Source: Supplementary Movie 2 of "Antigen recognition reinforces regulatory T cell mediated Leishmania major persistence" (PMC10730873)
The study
The authors use mice whose CD4+ T cells carry a receptor for PEPCK, a peptide of the parasite Leishmania major ("PEG" mice), to study how parasite-specific effector and regulatory T cells behave during infection, in culture and in living skin.

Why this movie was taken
It looks at T cell behaviour in a simplified setting, away from skin. Mouse bone marrow-derived macrophages (BMM, blue, CMAC dye), either uninfected or infected with GFP L. major (green), were embedded in a 3D collagen gel with two kinds of Th1 cells: control Th1 from wild-type mice (green, CMFDA) and PEG Th1 (red, CMTMR). Green therefore marks both control T cells and parasites. Two-photon imaging; each frame is a projection of 12 planes 4 µm apart, with stacks taken every 15 s. Title cards and labels name the condition; a drawing of the gel set-up sits to the right of the micrograph in the infected part. Printed scale bar 20 µm in the last frame (the description says 50 µm). The clock there reads 0:30:00, probably 30 min. Yellow arrows are not explained.

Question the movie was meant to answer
How do control and PEG Th1 cells move and interact with macrophages, with and without infection?

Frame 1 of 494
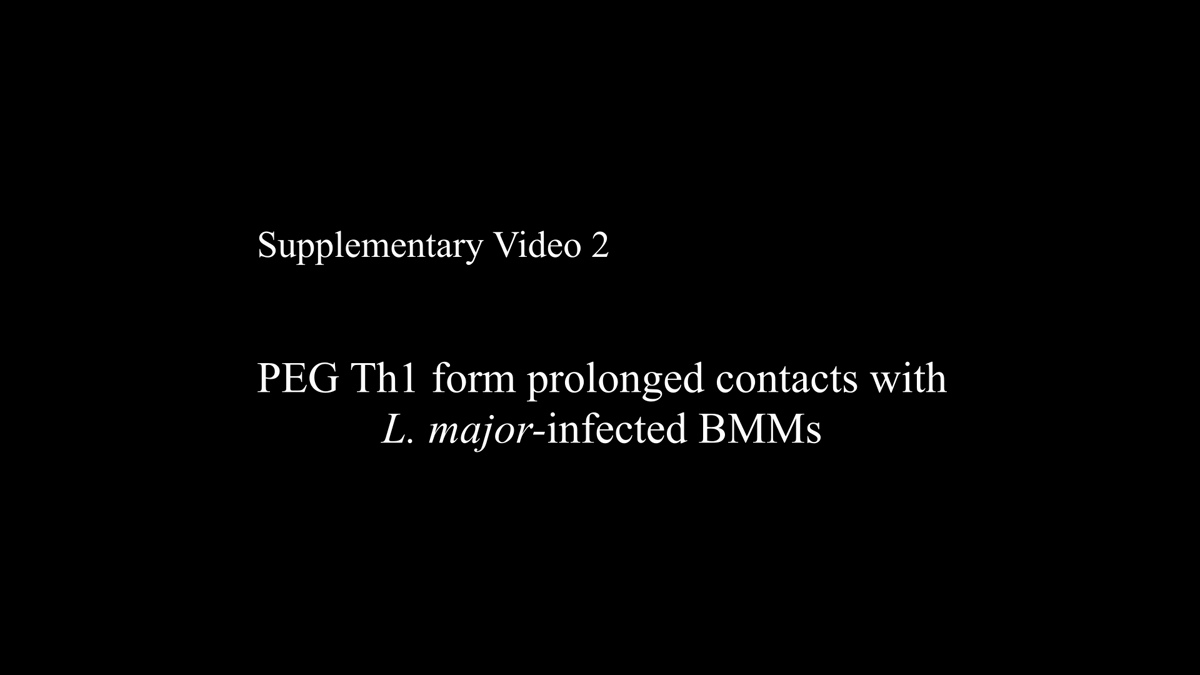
Th1 cells protect against Leishmania major by finding infected macrophages and activating them. The parasite lives as amastigotes inside the macrophage's phagolysosome, and the macrophage can load parasite peptides such as PEPCK onto MHC class II and display them. In other work, a CD4+ T cell whose receptor binds that complex receives a calcium-driven stop signal, tightens LFA-1 adhesion to ICAM-1, and forms a synapse through which it delivers IFN-γ; the macrophage then makes nitric oxide through iNOS and restrains the parasite. A T cell that finds no matching peptide normally keeps crawling and leaves after brief contact.

This experiment reduces that encounter to macrophages, PEG Th1 cells and control wild-type Th1 cells in a collagen gel, without skin's vessels, stroma or other leukocytes. Both Th1 populations share the same gel, so the controls show how Th1 cells move and touch macrophages without the PEPCK receptor, while uninfected macrophages show what PEG cells do without parasite antigen. Arrest that depends on antigen should appear only when PEG cells meet infected macrophages.

No cells are visible yet: the opening card only states the authors' conclusion, that PEG Th1 cells form prolonged contacts with infected macrophages, which the coming frames must support.

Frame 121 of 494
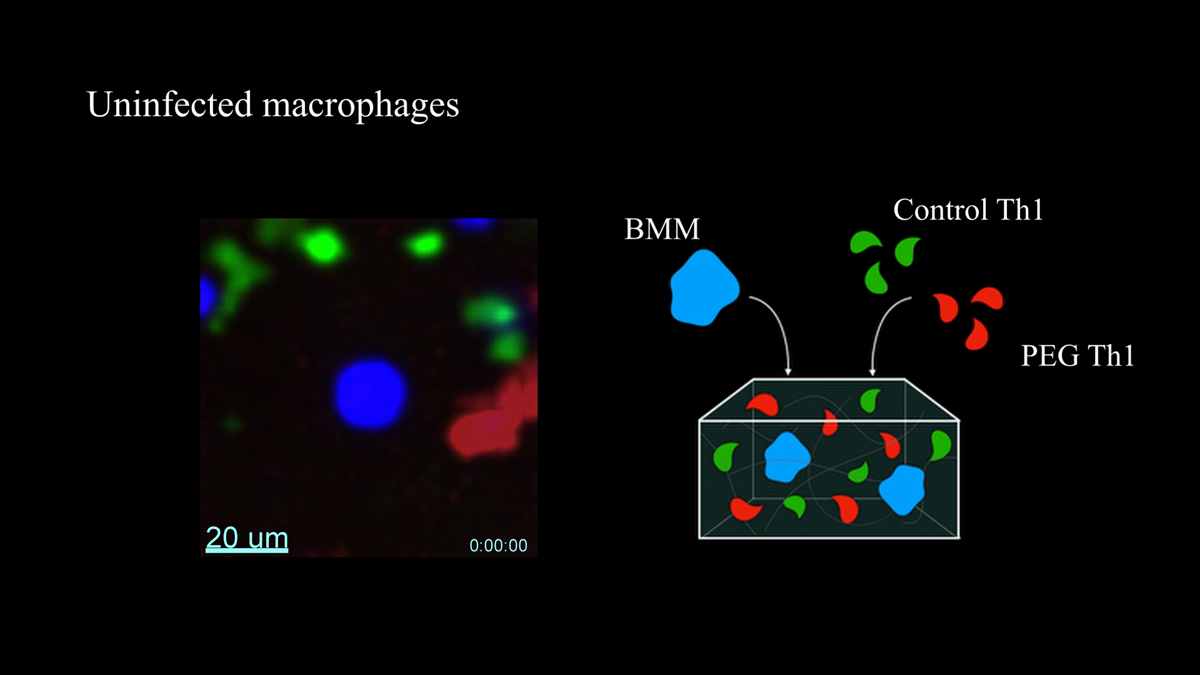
The system starts in its antigen-free state: an uninfected macrophage sits in collagen with both Th1 populations nearby, and no T cell touches it at time zero. With no parasites here, the CMFDA signal should mark control Th1 cells alone. The macrophage is round and about 17 µm across, probably because the soft gel gives it little to spread on.

Several Th1 cells look ready to crawl. A PEG cell roughly 12 µm from the macrophage is elongated and joins or overlaps others of its kind, and some control cells are drawn out while two are compact. In other work, T cells cross collagen by amoeboid movement, largely without integrin adhesion, by changing shape to fit the fibres [PMC2276041]. Shape alone cannot prove movement here.

One control cell overlaps CMAC signal near the PEG cells, and a compact one lies just beside it; these could be contacts with a second macrophage or cells stacked in the projected depth. Without PEPCK on display, any PEG contact should be brief.

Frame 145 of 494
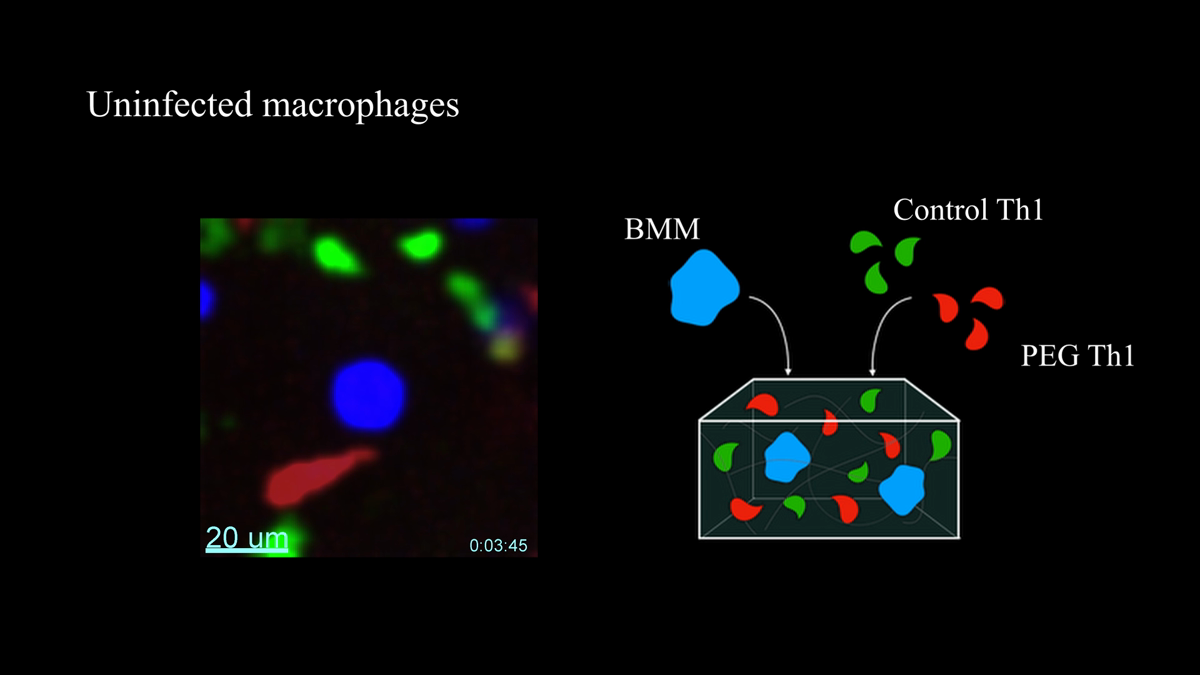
The lead PEG Th1 cell is scanning: it crawls past the uninfected macrophage without stopping, as expected if no PEPCK is displayed to its receptor. It separates from its PEG neighbours by about 0:45 and then travels at about 12 µm/min, with no clear slowing as it passes within 2–3 µm of the macrophage around 1:15–1:45. Any touch was glancing, although the depth projection leaves even that uncertain.

Its shape now supports the amoeboid crawling proposed earlier: a broad front leads a thin tail, probably the uropod pulled in by myosin II. Side protrusions appear around 1:00–1:15 and at 2:30 and are soon withdrawn, probably trial pseudopods probing the gel.

The other cells are less mobile. Two nearby control Th1 cells change shape but travel little. Beside the second CMAC signal, a compact control cell stays throughout, a PEG neighbour slides over it from about 1:00, and a further PEG signal holds at its far side, cut off by the edge of the field. Proximity can therefore last without antigen in both populations; whether these cells are bound there is unclear.

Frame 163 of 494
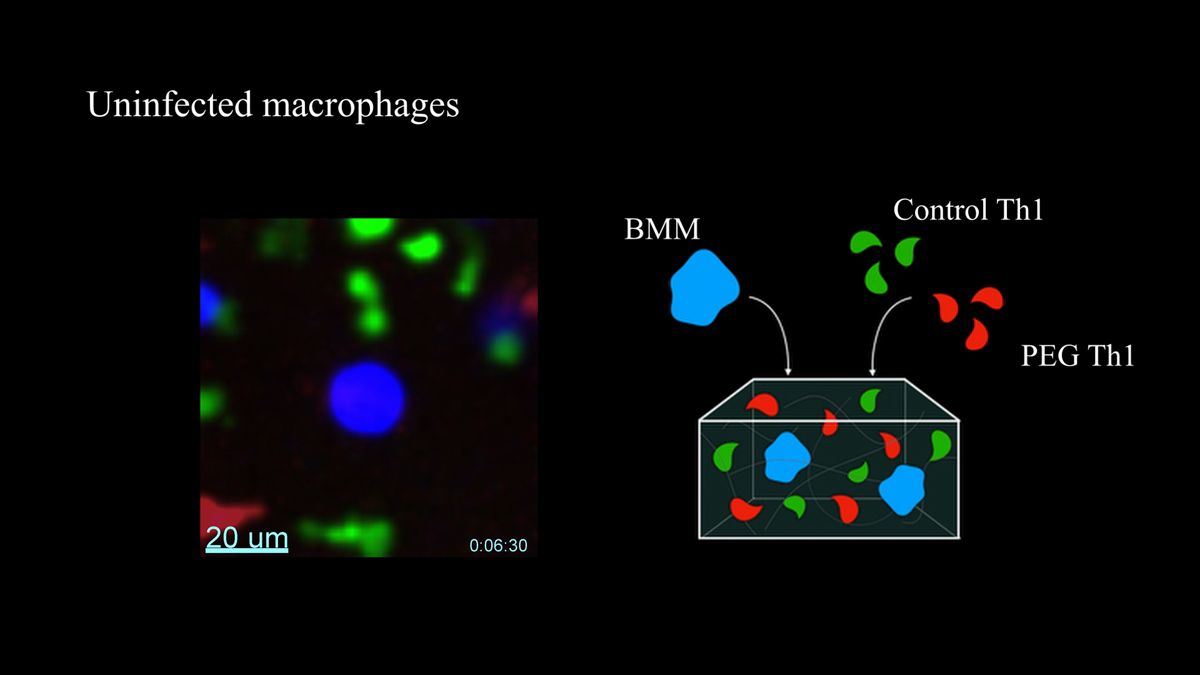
The uninfected macrophage still gives the PEG Th1 cell no reason to stay. That cell keeps crawling away, its tail moving about 30 µm in 2:45 (roughly 11 µm/min, matching its earlier pace), and is half out of view by 6:30. It overlaps a control Th1 cell around 4:30–5:00, but they soon separate.

A previously slow control cell now polarizes. It puts out a protrusion at 4:00, withdraws it by 4:30, extends another at 5:00, then draws its rear along toward the macrophage. By 6:30 it is hourglass-shaped and about 6 µm short of contact, probably squeezing through a narrow collagen pore, with myosin II driving its rear forward. Its approach could be chance; one track cannot show chemoattraction.

Control cells are therefore motile too, switching between pauses and runs. Beside the second CMAC signal, one elongated control cell pulls away while a compact one remains, so prolonged proximity without antigen is not universal.

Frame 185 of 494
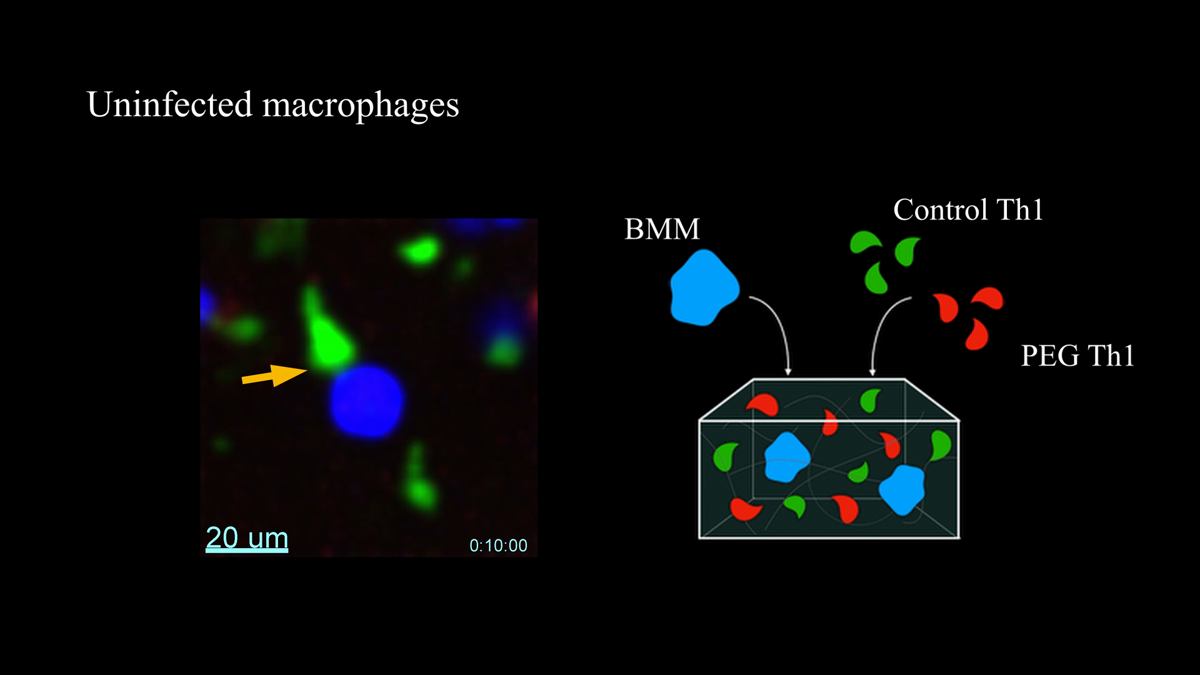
The uninfected macrophage also fails to hold the control Th1 cell that was approaching it. That cell reaches it at about 7:00, is stretched along its side by 8:15, and is clear of the far side by 8:45, giving under two minutes of apparent contact. It covers about 30 µm from 7:00 to 8:45, roughly 17 µm/min, so touching brings no stop. Without antigen, LFA-1–ICAM-1 grip probably stays too weak or transient to resist the crawling machinery, and the T cell slides around the macrophage, though the projection could hide a gap above or below it.

A second control cell then polarizes and crawls in, broad front leading and tail trailing, to touch the opposite side by 10:00. Successive visits could reflect chance, a shared collagen path or a weak attractant.

A faint PEG cell, probably near the edge of the imaged depth, is beside the macrophage at 7:00 and moves off by 8:15, again without arrest. Other cells visible only at 7:30 may reflect a depth shift.

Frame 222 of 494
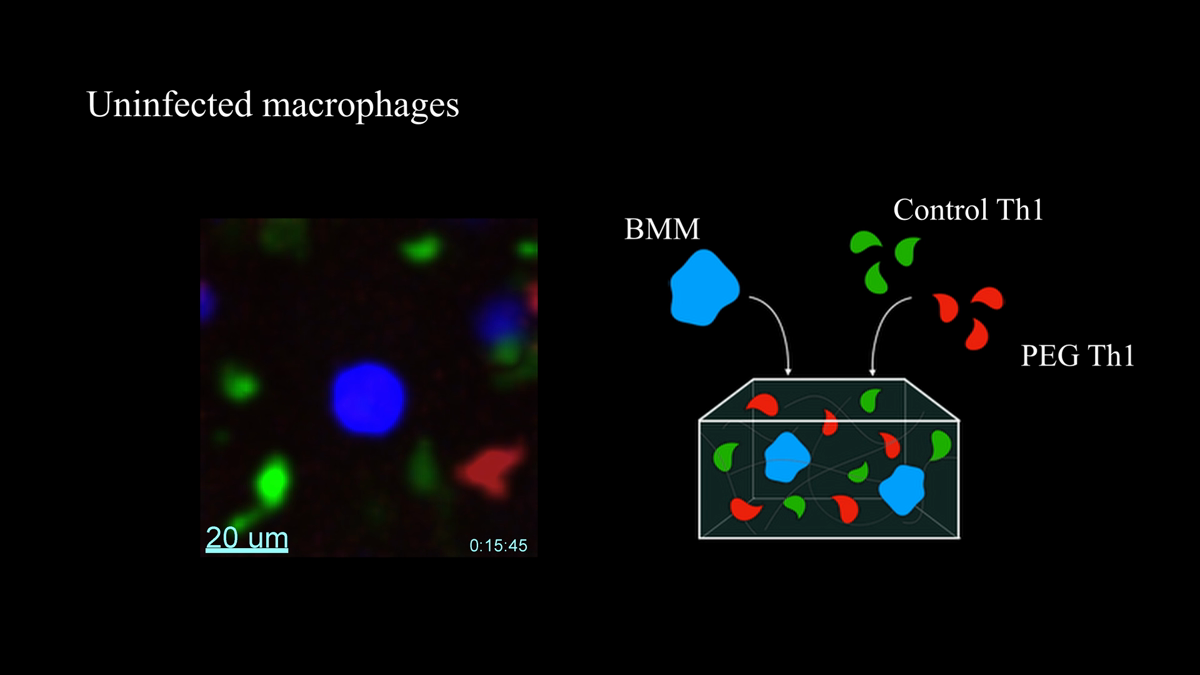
The uninfected macrophage slows its second control visitor more than the first, but still does not arrest it. This Th1 cell keeps apparent contact from 10:00 until its tail is just leaving at about 14:45, and is clear by 15:15. It travels about 33 µm while in contact, roughly 7 µm/min against 17 for the first cell, which has crawled out of view.

The T cell probably crawls over or under the macrophage: CMFDA and CMAC overlap in projection as its body shifts across, then it re-emerges intact on the far side, which argues against engulfment. LFA-1–ICAM-1 adhesion may add drag, or the route through the collagen may be tight. Either way, a crawling T cell can touch for nearly five minutes without PEPCK recognition, so antigen-driven contacts must outlast this visit.

The second CMAC signal sets a harder test. The compact control cell has stayed against it for the whole 15:45, and a PEG signal has persisted on its far side at the edge of the field. These cells may be bound, trapped or unhealthy, but they show that long proximity alone does not prove antigen recognition. Another PEG cell appears nearby at about 12:30 and crawls on at about 7 µm/min.

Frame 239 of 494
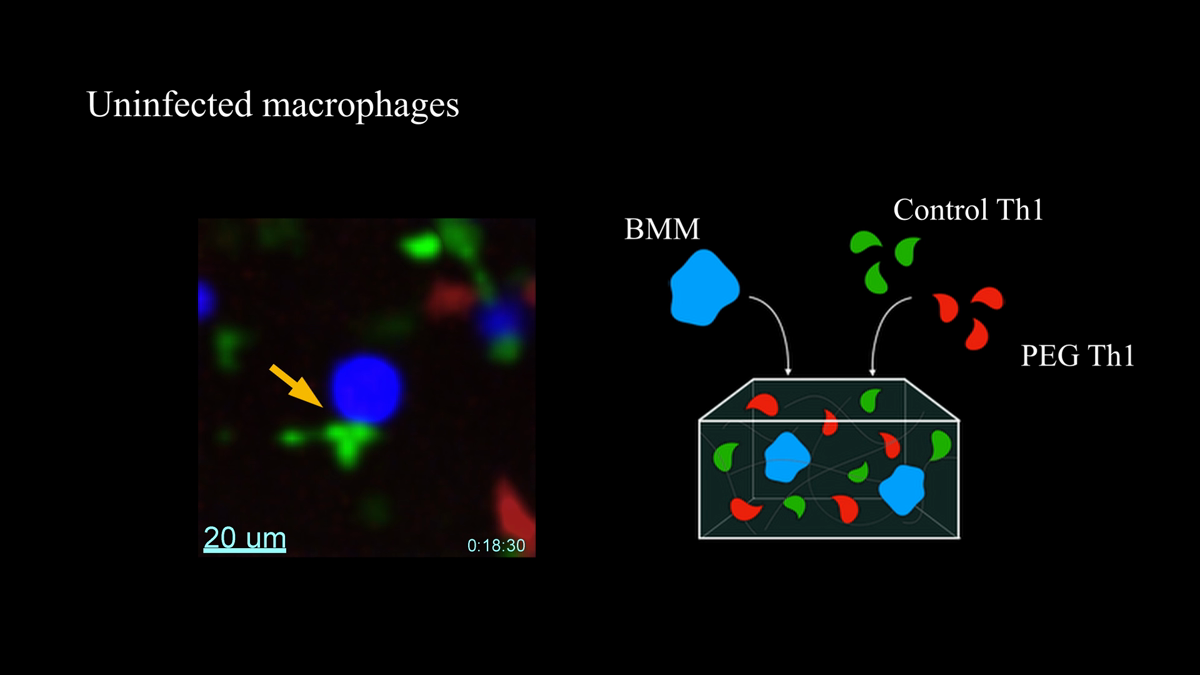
A third control Th1 cell finds the uninfected macrophage, and the contact slows it without yet stopping it. The cell first splits its front at about 16:30. The branch toward the macrophage wins and the body follows, probably because actin growth concentrates in one pseudopod and the rival withdraws. It covers about 11 µm in the minute before apparent contact near 17:30, then only about 6 µm in the next minute, sliding along the macrophage's edge.

Its long tail keeps being hauled in, so myosin II contraction at the rear probably continues, whereas an antigen-driven stop usually rounds the cell up. By 18:30 it has also pushed a new protrusion away from the macrophage, perhaps an early exit route. The yellow arrow probably marks this contact; one minute cannot show its duration.

At the second CMAC signal, a control cell emerges and crawls off, drawing out a thin tail, while the compact one stays. The free PEG cell seen earlier reaches the edge of view, and another passes beside that signal.

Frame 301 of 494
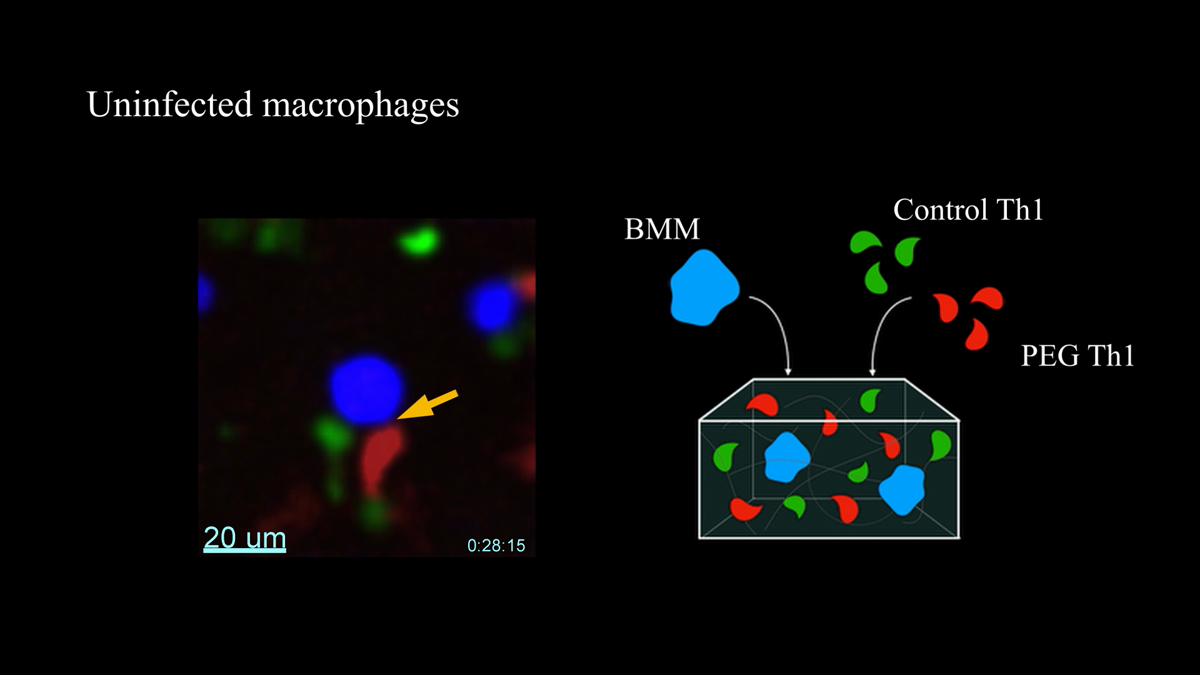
The uninfected macrophage releases its third control Th1 cell and then meets a PEG Th1 cell. By 21:15 the control cell's body has crawled away with only the tail touching, and by 22:30 the tail is free. The early exit route proposed earlier probably became its new front, and the uropod let go last. Contact lasted about 4.5 minutes, close to the second visitor's and again without arrest.

The PEG cell lingers at the edge of view until about 25:00, partly overlapped by the departing control cell, then advances about 13 µm by 26:30 and 8 µm more by 28:15, reaching the macrophage still elongated. Without displayed PEPCK it should leave, but this contact is too new to judge.

Another control cell skirts the macrophage about 9 µm away around 24:00 and turns down toward the same spot, where the control cells overlap. From about 27:00 one of them turns back and climbs beside the PEG cell on a nearly parallel course, which favours a shared collagen path or a weak common cue over receptor specificity.

PEG signal remains next to the second macrophage, partly out of view, as it has almost since the start, so lingering without antigen is not limited to control cells.

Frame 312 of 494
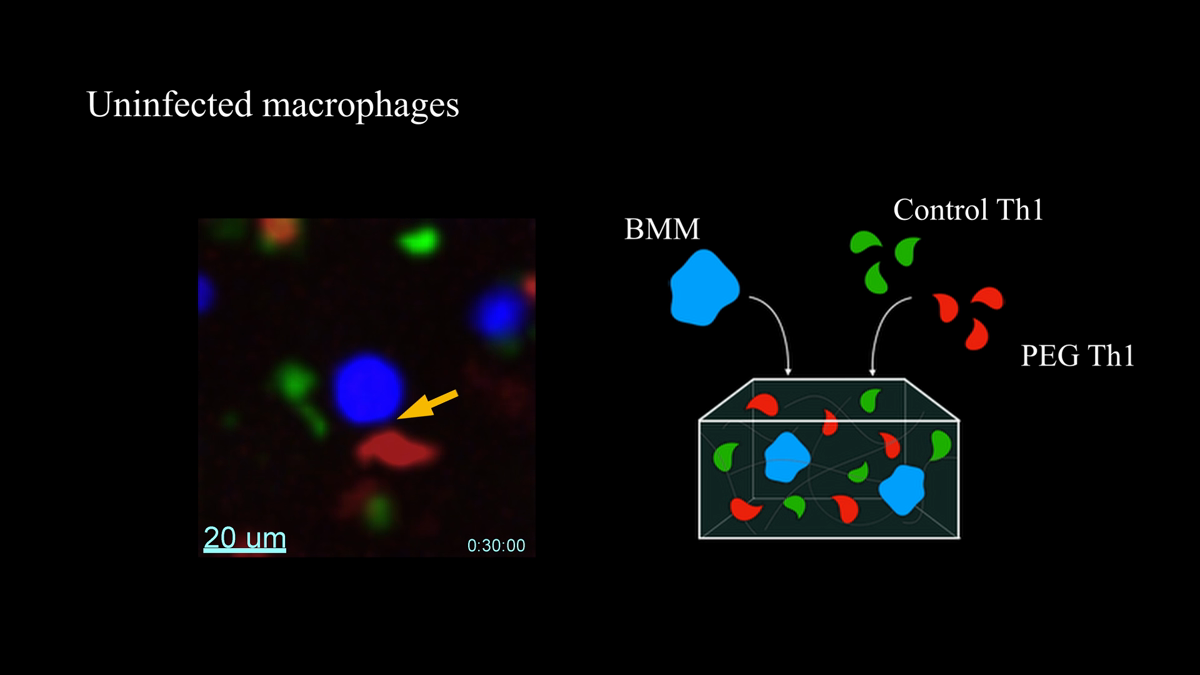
The uninfected macrophage does not make the PEG Th1 cell round up or spread, but this encounter is still open when the condition ends. The PEG front comes within about half a micrometre at 28:30–28:45, probably touching, then a narrow gap of 2–3 µm opens by 29:15–29:30 and remains at 30:00. The cell bends sideways, pushes out a new front along a course skirting the macrophage and draws in its old rear. Actin growth has probably shifted to that flank, with myosin II retracting the hooked tail. Turning costs it progress: its body shifts only about 5 µm in 1:45, so it has slowed without visibly arresting. The arrow keeps marking it to the end, so a loose or renewed contact cannot be ruled out.

The neighbouring control cell passes about 2 µm from the macrophage along its other side at about 9 µm/min, tail trailing. The two part ways, which weakens the shared-path idea, at least beyond this point.

The crawling visitors thus set a baseline of under five minutes, but a single PEG approach is thin evidence, and PEG signal beside the second uninfected macrophage persists throughout.

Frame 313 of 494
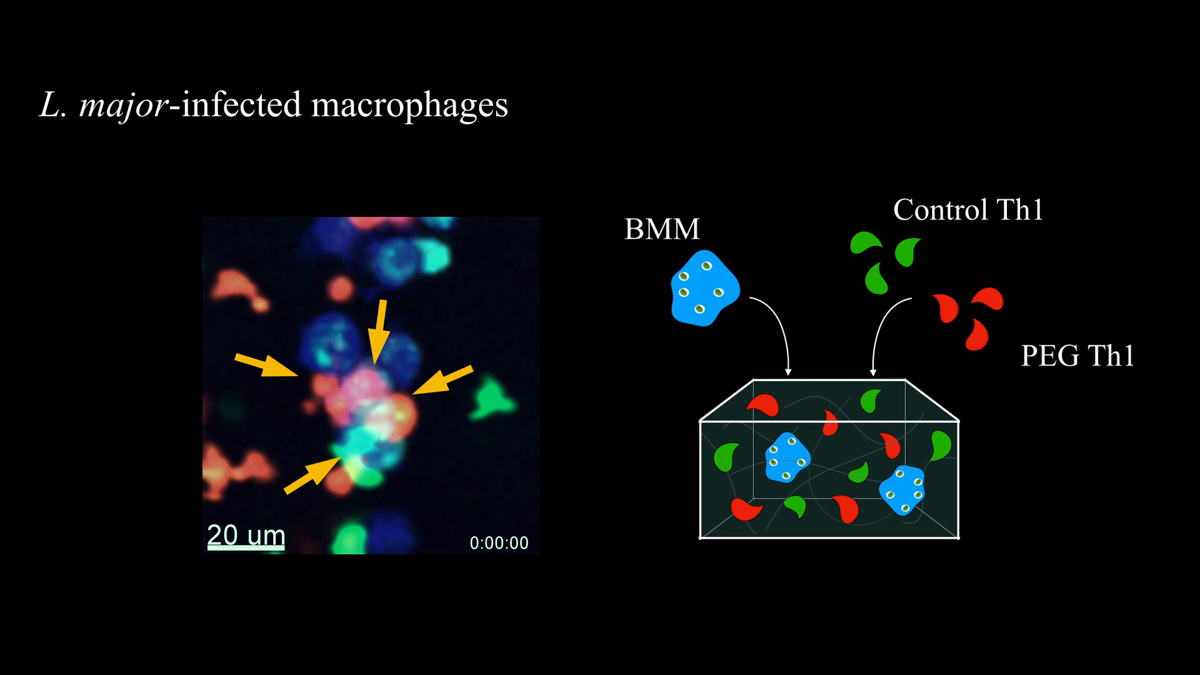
The system now contains the missing ingredient, parasite antigen. This is a new gel at its own time zero, so none of these cells continues from the last field. Patchy GFP inside several macrophages probably marks L. major amastigotes in phagolysosomes, from which PEPCK could reach MHC class II. Signal inside a macrophage outline therefore likely reports parasites, while the solid, branched cell lying apart is a control Th1 cell; where the signals overlap, the two are hard to separate.

Several PEG Th1 cells already crowd a cluster of infected macrophages, and PEG signal also lies among macrophages at the edge of the field. Those at the cluster are mostly compact and rounded, while some farther away are drawn out, which fits a stop signal and synapse formation through the PEPCK receptor. One snapshot cannot prove arrest, however: a distant PEG cell is round too, a likely control cell also overlaps a macrophage, and clustered macrophages offer more surface to meet by chance. PEG cells must now outlast the visits of under five minutes timed without antigen, and preferably do so while still visibly active, because immobile cells of both kinds lingered beside one uninfected macrophage.

